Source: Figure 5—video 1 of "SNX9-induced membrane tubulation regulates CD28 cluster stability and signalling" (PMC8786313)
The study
The authors image activated T cells to ask how SNX9, a BAR-domain protein, relates to the co-stimulatory receptor CD28 at the immunological synapse, and test what SNX9 does in CD28 signalling.

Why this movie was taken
To follow receptor molecules marked in one part of the cell. Live wild-type Jurkat T cells sit on glass coated with anti-CD3ε and anti-CD28 antibodies, which activates them. Top row: SNX9-EGFP (cyan) with CD28-PA-mCherry (magenta). Bottom row: SNX9-EGFP (cyan) with TCRζ-PA-mCherry (magenta). Columns: SNX9, receptor, merge. PA-mCherry fluoresces only after activation by 405 nm light, applied three consecutive times to a region at the cell periphery; the region is not outlined in the frames seen. According to the caption, cells were then imaged for 250 s at 2.5 s intervals. The file has about 33 distinct frames, so the time per frame is uncertain. No clock or scale bar is visible.

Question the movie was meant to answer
Where does each photoactivated receptor appear over time, and how does its distribution compare with that of SNX9?

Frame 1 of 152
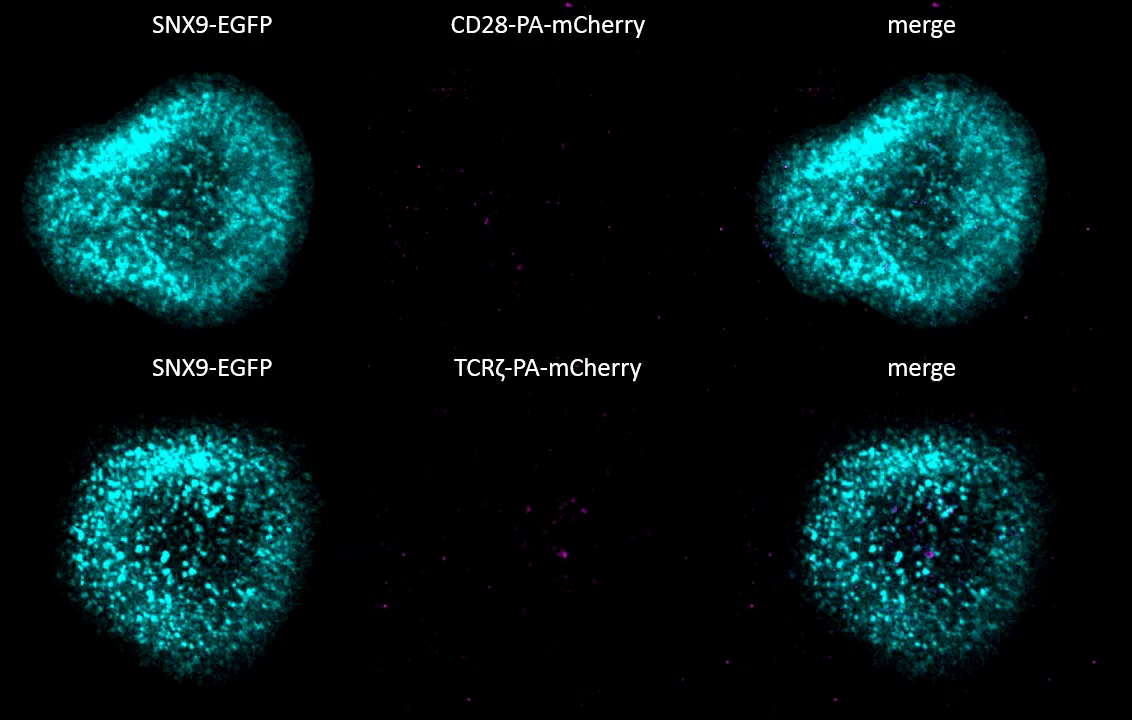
Both Jurkat cells have spread on the antibody-coated glass, which stands in for an antigen-presenting cell, so the contact face acts as a synapse engaging the TCR complex through CD3ε together with CD28. In other work, TCR microclusters form near the edge and are carried inward by actin flow and dynein, and receptors are also internalised and recycled through vesicles. SNX9 senses curved, phosphoinositide-rich membrane through its PX-BAR module and recruits dynamin and N-WASP through its SH3 domain, linking endocytosis to actin assembly.

SNX9 is already abundant at or near the contact. In the CD28 cell it forms a dense mesh of small puncta, richest along one flank and sparser centrally; in the TCRζ cell it forms more discrete, larger puncta around a depleted centre. These could be endocytic pits, tubules or vesicles; one frame cannot distinguish them.

Both receptors are almost dark, as expected if PA-mCherry has not yet been activated. That darkness does not mean the receptors are absent. The few central TCRζ specks may be spontaneously activated protein or autofluorescence. Peripheral activation should therefore mark a local receptor cohort, whose later appearance elsewhere would report transport or diffusion, provided stray activation is minor.

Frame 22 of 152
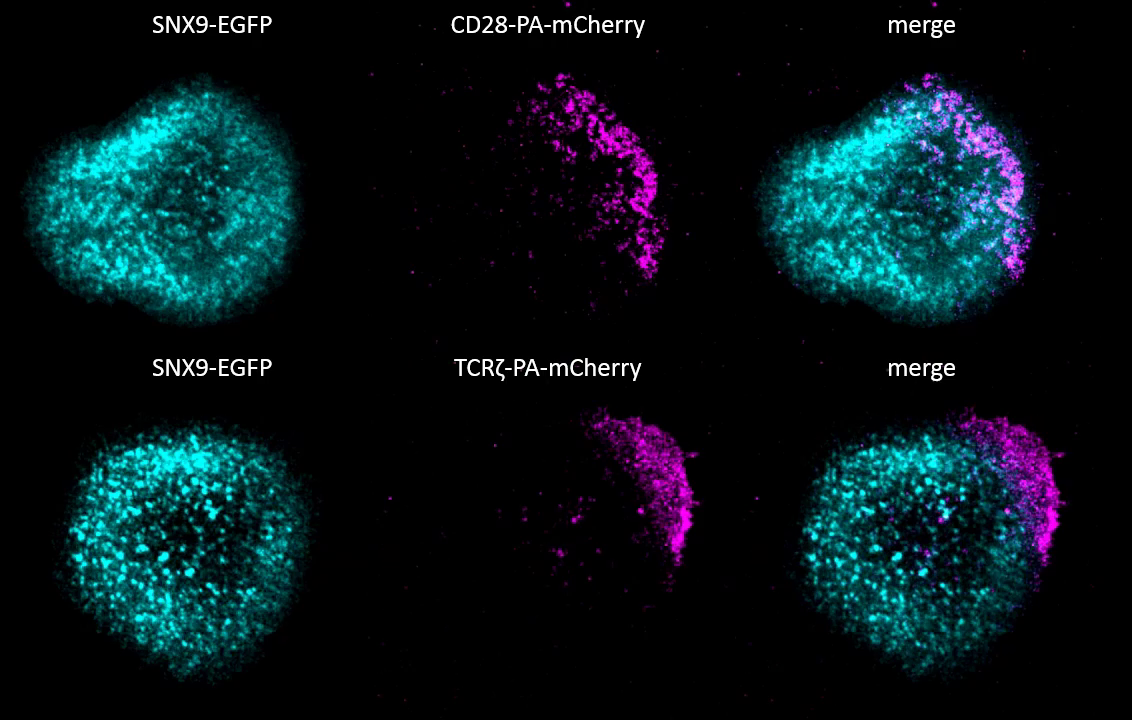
The first 405 nm light has now lit a peripheral receptor cohort in each cell. This sudden appearance is light converting dark PA-mCherry into its fluorescent form, not receptor arriving or being made. The labelled cohorts already differ. CD28 sits in coarse, irregular clusters along the margin, with smaller puncta trailing inward, and much of it overlies SNX9-bearing membrane. TCRζ forms a finer-grained, more continuous crescent with short spikes at its edge, probably filopodia or ruffles, and much of it lies outside the SNX9-rich zone.

CD28 clustering probably reflects engagement by immobilised anti-CD28, perhaps with some receptor in SNX9-coated pits or tubules; overlap at this resolution does not show binding. The inward CD28 puncta might be early movement, but light spread or activation of vesicles above the contact would look the same. Some central TCRζ specks predate activation, so they are not evidence of transport.

SNX9 keeps its overall pattern but dims in both cells where the receptors light up, by about a quarter to a third against 7% elsewhere. That points to 405 nm light bleaching EGFP at the targeted margin more than to retraction, and it makes SNX9 an internal marker of where the light fell.

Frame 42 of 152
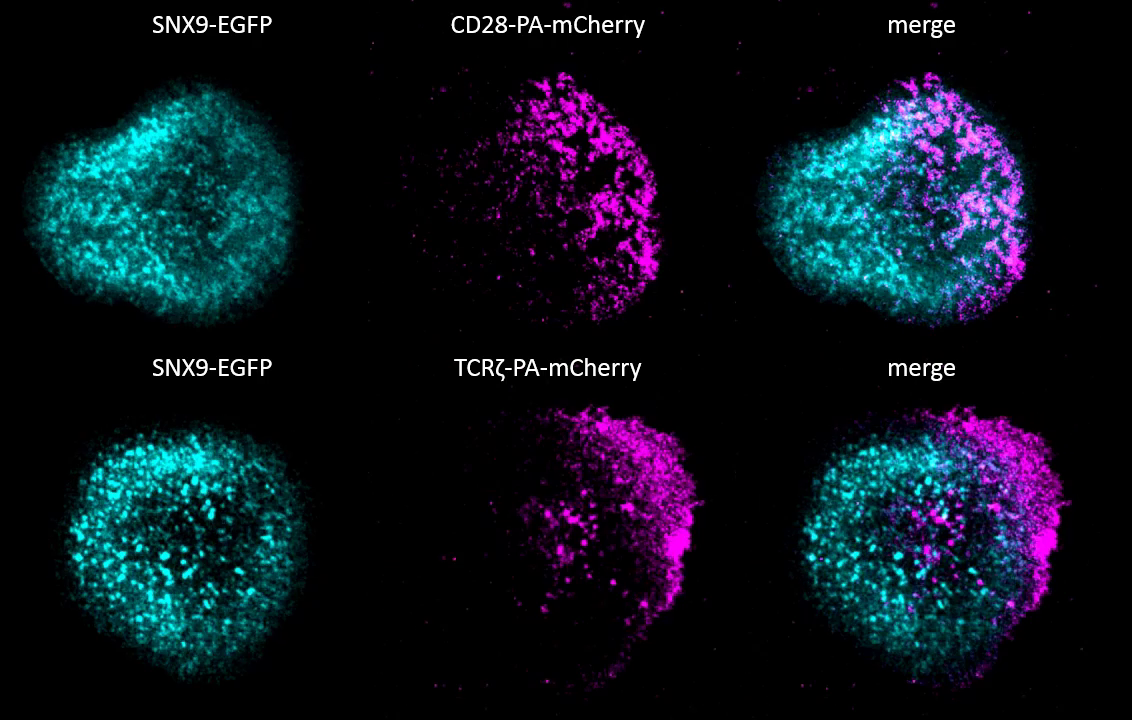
Both cells are gaining fluorescent receptor faster than transport alone would readily explain, so repeated 405 nm activation probably drives most of this increase. Labelled CD28 and TCRζ more than double in two steps, within and beyond the original crescents, and SNX9 at the lit margin dims with each step, as continued exposure predicts.

CD28 now forms a coarse, holed network at the flank, with puncta reaching across the centre. TCRζ remains a dense marginal band, but its central puncta have become brighter and more numerous, several at spots already faintly marked. In earlier work on Jurkat cells labelled the same way on anti-CD3ε/anti-CD28, most activated TCRζ was in vesicles within 20 s (PMC5913236), so endocytosis of the marginal cohort is a good guess for these puncta. Microclusters carried by actin flow, about 0.1 µm/s in Jurkat cells (PMC2912367), would probably be too slow. Stray light on a pre-existing endosomal pool could still add some, although central SNX9 dims no more than elsewhere.

Many central TCRζ puncta lie beside SNX9 puncta rather than on them, whereas CD28 clusters still overlap SNX9-bearing membrane.

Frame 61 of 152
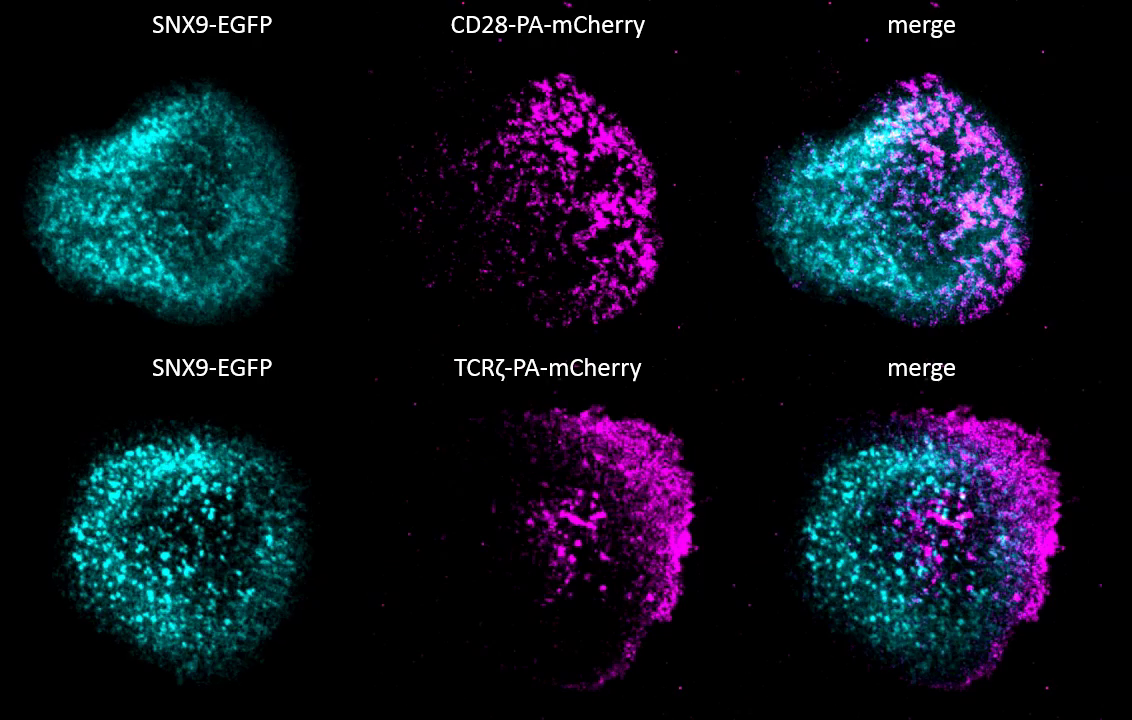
Labelling is still in progress while receptor already spreads from the margin. Total TCRζ rises by about a quarter and CD28 by about a sixth, and SNX9 at the activated edge dims further, so another 405 nm exposure is the simplest reading. TCRζ's brightest marginal patch shrinks while a fine haze fills in behind the edge and the crescent lengthens around the rim. Lateral diffusion in the plasma membrane would produce that spread, but fresh activation is mixed in, so the two cannot yet be separated.

Centrally, TCRζ gains more than the cell as a whole: separate puncta give way to larger spots and a short branched structure, probably clustered or tubular endosomes near the recycling compartment. Uptake of marginal receptor would fit, but no punctum can be followed in from the edge.

CD28 keeps the same coarse, holed network on SNX9-bearing membrane, as expected if immobilised anti-CD28 restrains it, while small inner puncta rearrange and the first few appear on the far flank. SNX9 remains punctate. A few central TCRζ spots coincide with SNX9, but most lie beside it, so endosomes of different identity or stage remain plausible.

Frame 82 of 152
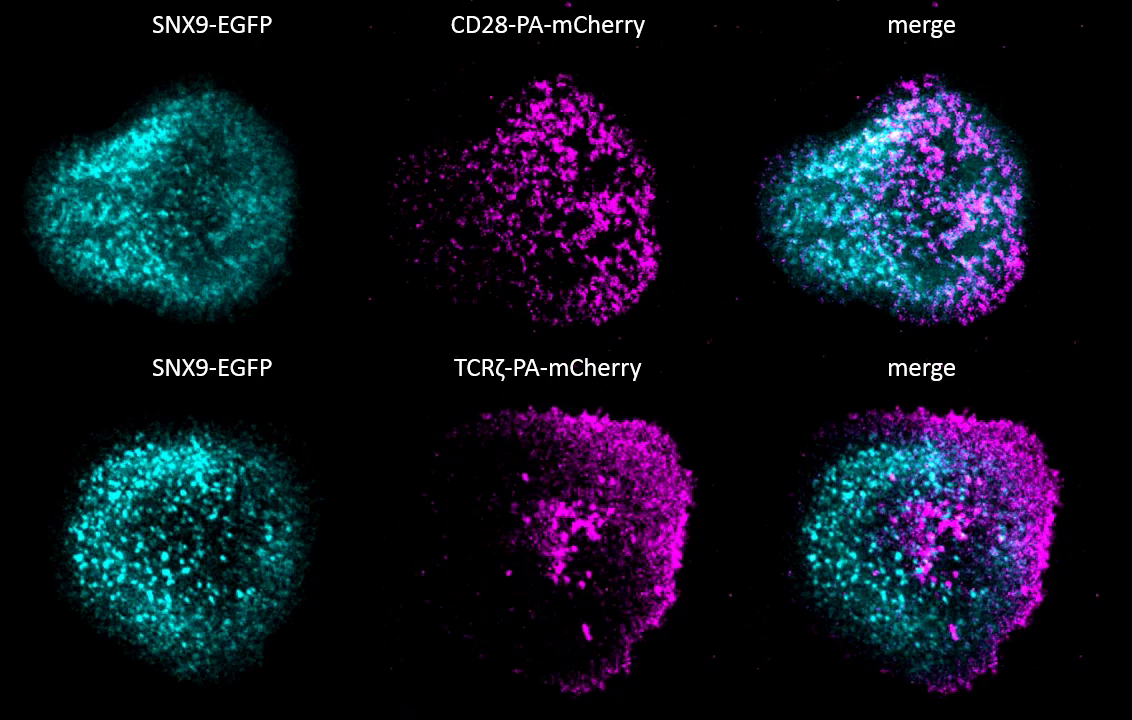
Activation now ends, so what follows can be read as receptor moving. TCRζ stops rising early in this interval and CD28 slightly later. SNX9 at each lit margin stops dimming and begins to recover, sooner in the TCRζ cell. Fluorescent SNX9 moving in from unbleached membrane or cytosol would explain this, as would EGFP leaving a dark state, so SNX9's steady pattern probably conceals exchange.

CD28 has a mobile fraction as well as a restrained one: its network persists and its marginal clusters thin, while small separate puncta roughly triple in number across the far, SNX9-rich flank. Diffusing receptors captured by immobilised anti-CD28 could produce these, as could vesicles; without continuous tracks the two cannot be told apart. CD28 builds no comparable central store.

TCRζ spreads as a fine haze around the rim, as membrane diffusion predicts, with little reaching the far flank, and its central group grows while the marginal crescent weakens. Its central spots merge into a compact, lobed cluster, probably endosomes gathering near the centrosome. A short rod-like TCRζ structure below this cluster then lies nearer the rim, perhaps a tubular carrier heading outward on a microtubule. Most central TCRζ still lies beside SNX9 puncta.

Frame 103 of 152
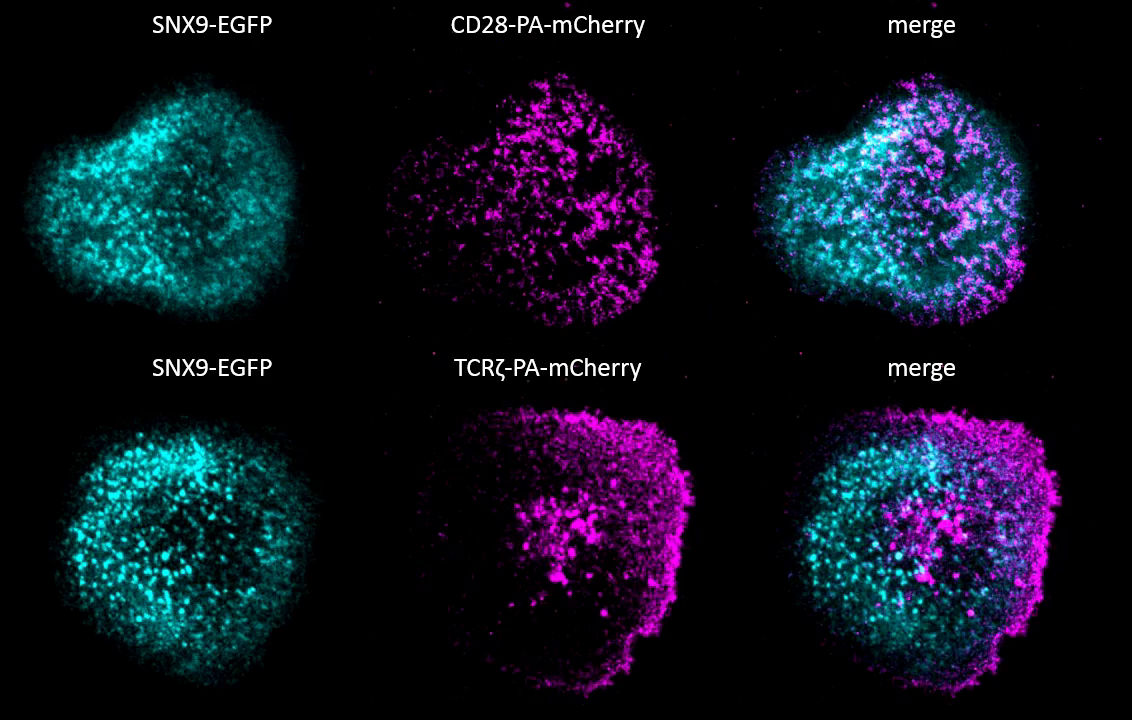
TCRζ's central endosomal store is being remodelled while its surface pool keeps spreading. The short branched structure breaks into rounder, separate spots over a slightly wider central area, so the compact cluster in my last note was transient. Tubules dividing into vesicles, or endosomes moving apart on microtubules, could each do this. The rod near the lower rim is gone, and a round spot now sits close by on its inward side. It may have rounded up or left the focal plane, which weakens my guess of an outbound carrier. TCRζ haze traces farther around the rim, as expected from membrane diffusion, yet the marginal crescent persists, probably because some receptor is held by anti-CD3ε.

CD28's coarse network keeps its layout, but its clusters shrink into finer pieces: the activated margin loses about a quarter of its signal while the sparse puncta on the SNX9-rich far flank persist. Bleaching alone should dim both alike, so release and dispersal or internalisation probably contributes. Total TCRζ signal does not fall, though that is another cell. SNX9 continues a slow recovery at both activated margins and dims slightly on the CD28 cell's far flank, as exchange across the cell would predict. CD28 still builds no central store like TCRζ's.

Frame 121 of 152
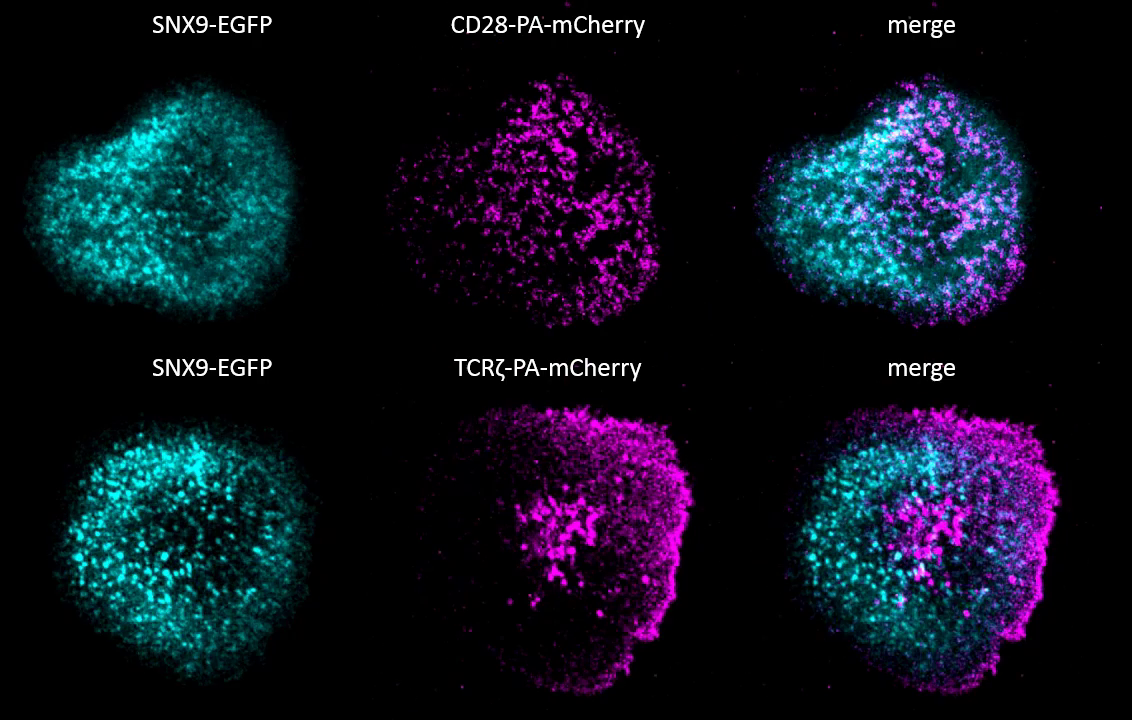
TCRζ's central endosomes have drawn back together: the separate round spots of my last note now form linked, branched chains in a tighter central group. The earlier break-up was therefore not one-way fragmentation. Endosomes repeatedly meeting and separating on microtubules near the centrosome would fit, as would fusion and tubulation, but contact cannot be told from fusion here. At the group's lower edge, a few TCRζ spots now coincide with SNX9 puncta; this may be brief contact or vertical overlap, since most still lie beside SNX9.

TCRζ's surface haze continues to even out and fills more of the lower contact, as membrane diffusion predicts, while the marginal crescent stays dense. The far flank remains nearly empty of it.

CD28 breaks further into small clusters, with its marginal patches thinning, while discrete puncta remain spread across the far SNX9-rich flank. Local reorganisation of surface or tubular CD28 is plausible, with some loss probably from bleaching. SNX9 keeps its pattern, so these receptor rearrangements need no large-scale SNX9 relocation.

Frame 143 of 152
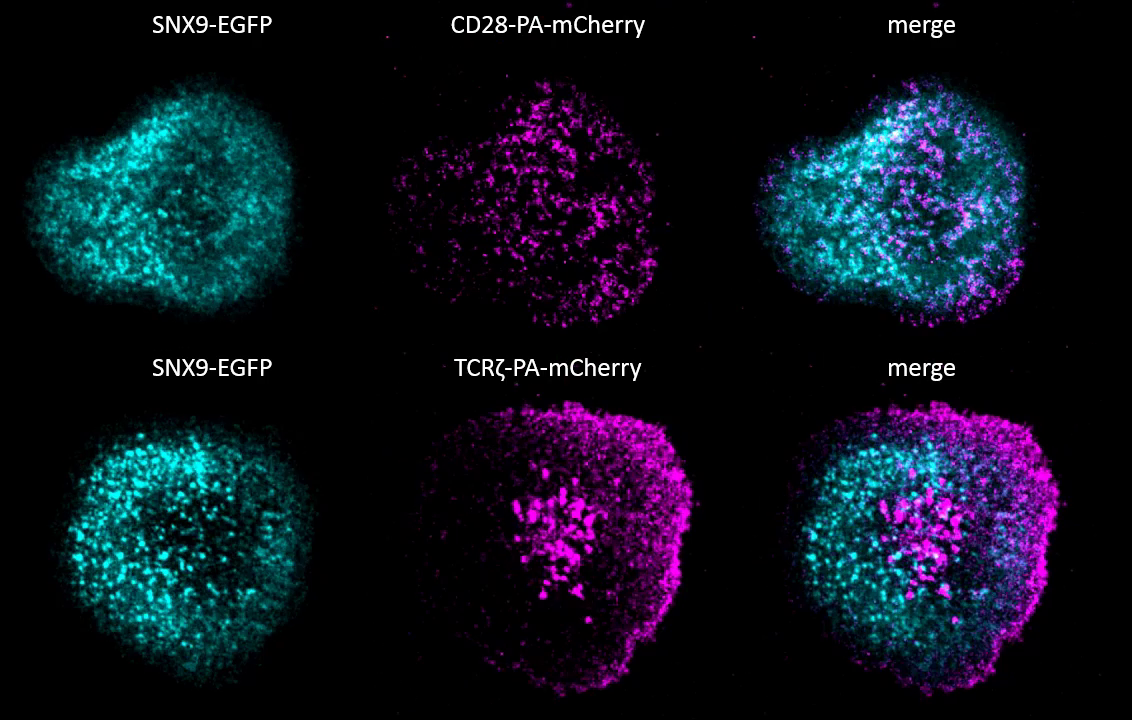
TCRζ's surface pool keeps equilibrating across the contact while its central store grows. The marginal crescent, which I had called dense, now thins and softens slightly while haze extends along the upper rim and sparse specks reach the far flank. Loss at the source with gain farther away, at nearly constant total, favours membrane diffusion, with anti-CD3ε probably slowing the remainder.

TCRζ's central endosomes loosen once more from linked chains into rounder, brighter spots, and together gain about 30% in signal. With activation over, continued delivery of receptor taken up elsewhere is the likeliest source, though endosomes entering the focal plane could add. The looser layout supports repeated association and separation rather than steady fusion. Elongated TCRζ structures appeared briefly between this group and the lower rim, leaving one small spot. They could be tubular carriers or aligned vesicles, but their direction cannot be read.

CD28 dims over most of its network without changing its layout, by about a third at the activated margin but hardly at all on the far flank. Bleaching probably takes some of it, but such uneven loss needs exchange or local removal as well, and the distribution becomes more even. CD28 still forms no comparable central store. SNX9 holds its pattern, and most central TCRζ remains beside its puncta.

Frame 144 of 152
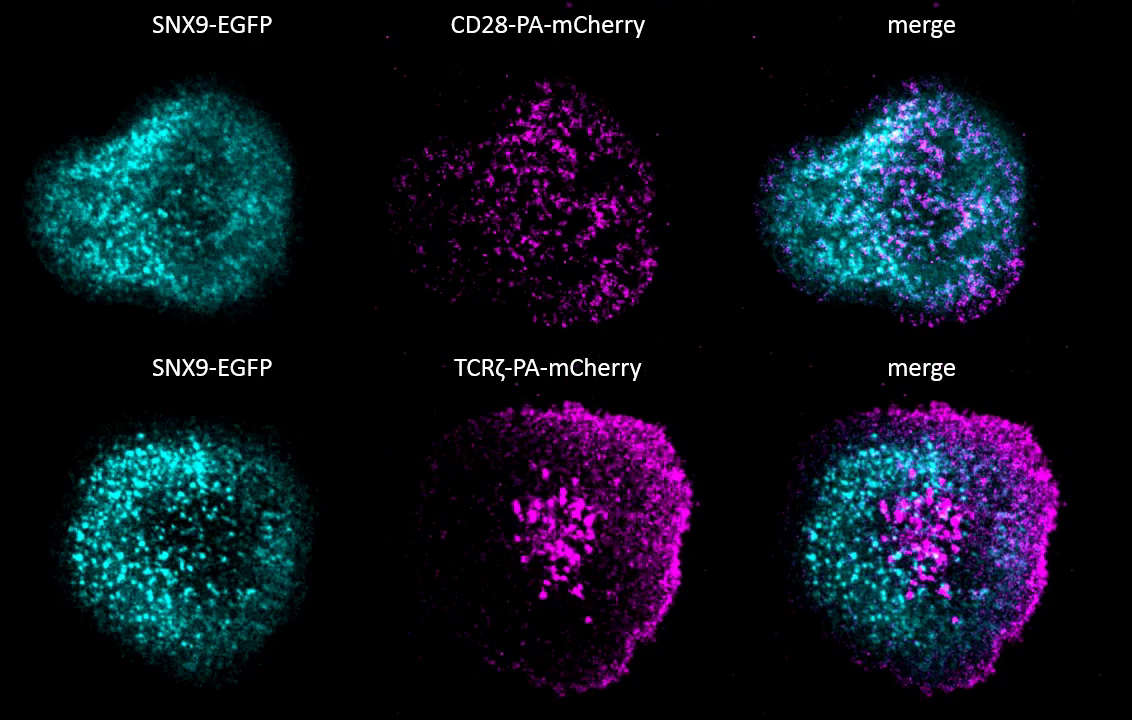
Neither cell visibly changes here: SNX9 puncta, CD28 clusters, the TCRζ crescent and its central endosomes all keep their places. The file holds only 15 distinct exposures, each held for about ten frames, and this is the previous one repeated. The stillness therefore cannot be read as receptors being immobilised or endosomes pausing.

The arrangement still shows the contrast built up so far. Labelled CD28 is scattered as small clusters across the contact, including the SNX9-rich far flank, while TCRζ is split between a marginal surface pool and a central group of probable endosomes, most of them beside SNX9 puncta. The TCRζ crescent remains the densest part of its surface pool, so its softening in my last note was only partial, and much of that receptor is probably still held or slowed near the edge.

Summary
Two activated Jurkat cells spread on anti-CD3ε/anti-CD28, with SNX9 already punctate at or near the contact (frame 1). Frame numbers serve as times because the file holds only 15 distinct exposures at an uncertain interval. From frame 22, 405 nm light revealed peripheral receptor cohorts. Labelling kept rising until about frame 62 (TCRζ) or 72 (CD28), while SNX9 at the lit margins bleached, then partly recovered. SNX9 thus keeps its pattern but probably exchanges.

CD28 formed a coarse, holed network. Small puncta accumulated across the far, SNX9-rich flank (frames 42–82) and persisted while the network thinned, losing nearly half its total signal (frames 82–144). Loss was heaviest at the activated margin, so bleaching alone is unlikely.

TCRζ formed a fine marginal crescent whose haze spread around the rim (frames 52–143), as membrane diffusion predicts. A central group, probably endosomes, brightened and kept growing after labelling ended (frames 62–143) as the margin weakened, consistent with uptake and inward transport.

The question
The movie answers most of it. CD28 appears as clusters near the activated flank (frames 22–42), then as puncta across most of the contact (frames 72–144), and its fine pattern matches SNX9's better than chance. TCRζ occupies the margin and a central group, with little reaching the far flank; its central spots meet SNX9 puncta no more often than chance. The contrast is clear in these two cells. Less clear is how receptors got there: no punctum was tracked from the edge, some central TCRζ was visible before activation, and stray light may have labelled internal pools. In comparable Jurkat cells most activated TCRζ was in vesicles within 20 s (PMC5913236), which favours endocytosis. Overlap shows neither binding nor SNX9-dependent transport.

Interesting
The central TCRζ group gains signal after labelling ends while the marginal crescent weakens (frames 62–143), and modestly tightens and loosens meanwhile (frames 82, 103, 121, 143). Receptor is probably being delivered to endosomes that meet and separate on microtubules. The gain is clear, the mechanism a guess. Image Rab5 or Rab11 at high speed, then add dynasore or nocodazole.

CD28 reaches the far flank without building a comparable central store, while TCRζ does the reverse. The receptors may differ in sorting, antibody capture or diffusion. In the study's bleaching movie, the CD28 patch in the cell with added SNX9 hardly recovers while the one without recovers more, so SNX9 may restrain CD28. Confidence is moderate, with one cell each. Compare many cells, omit anti-CD28, deplete SNX9, and separate surface from internal receptor by acid quenching of a pH-sensitive tag.

TCRζ's densest crescent lies at a margin where SNX9 is sparse, already so at frame 1. The edge may lack SNX9-recruiting lipid or curvature. Confidence is low, since one flank was labelled and light bleached SNX9 there. Image SNX9 with actin and PI(3,4)P2 probes, and activate TCRζ on other flanks.

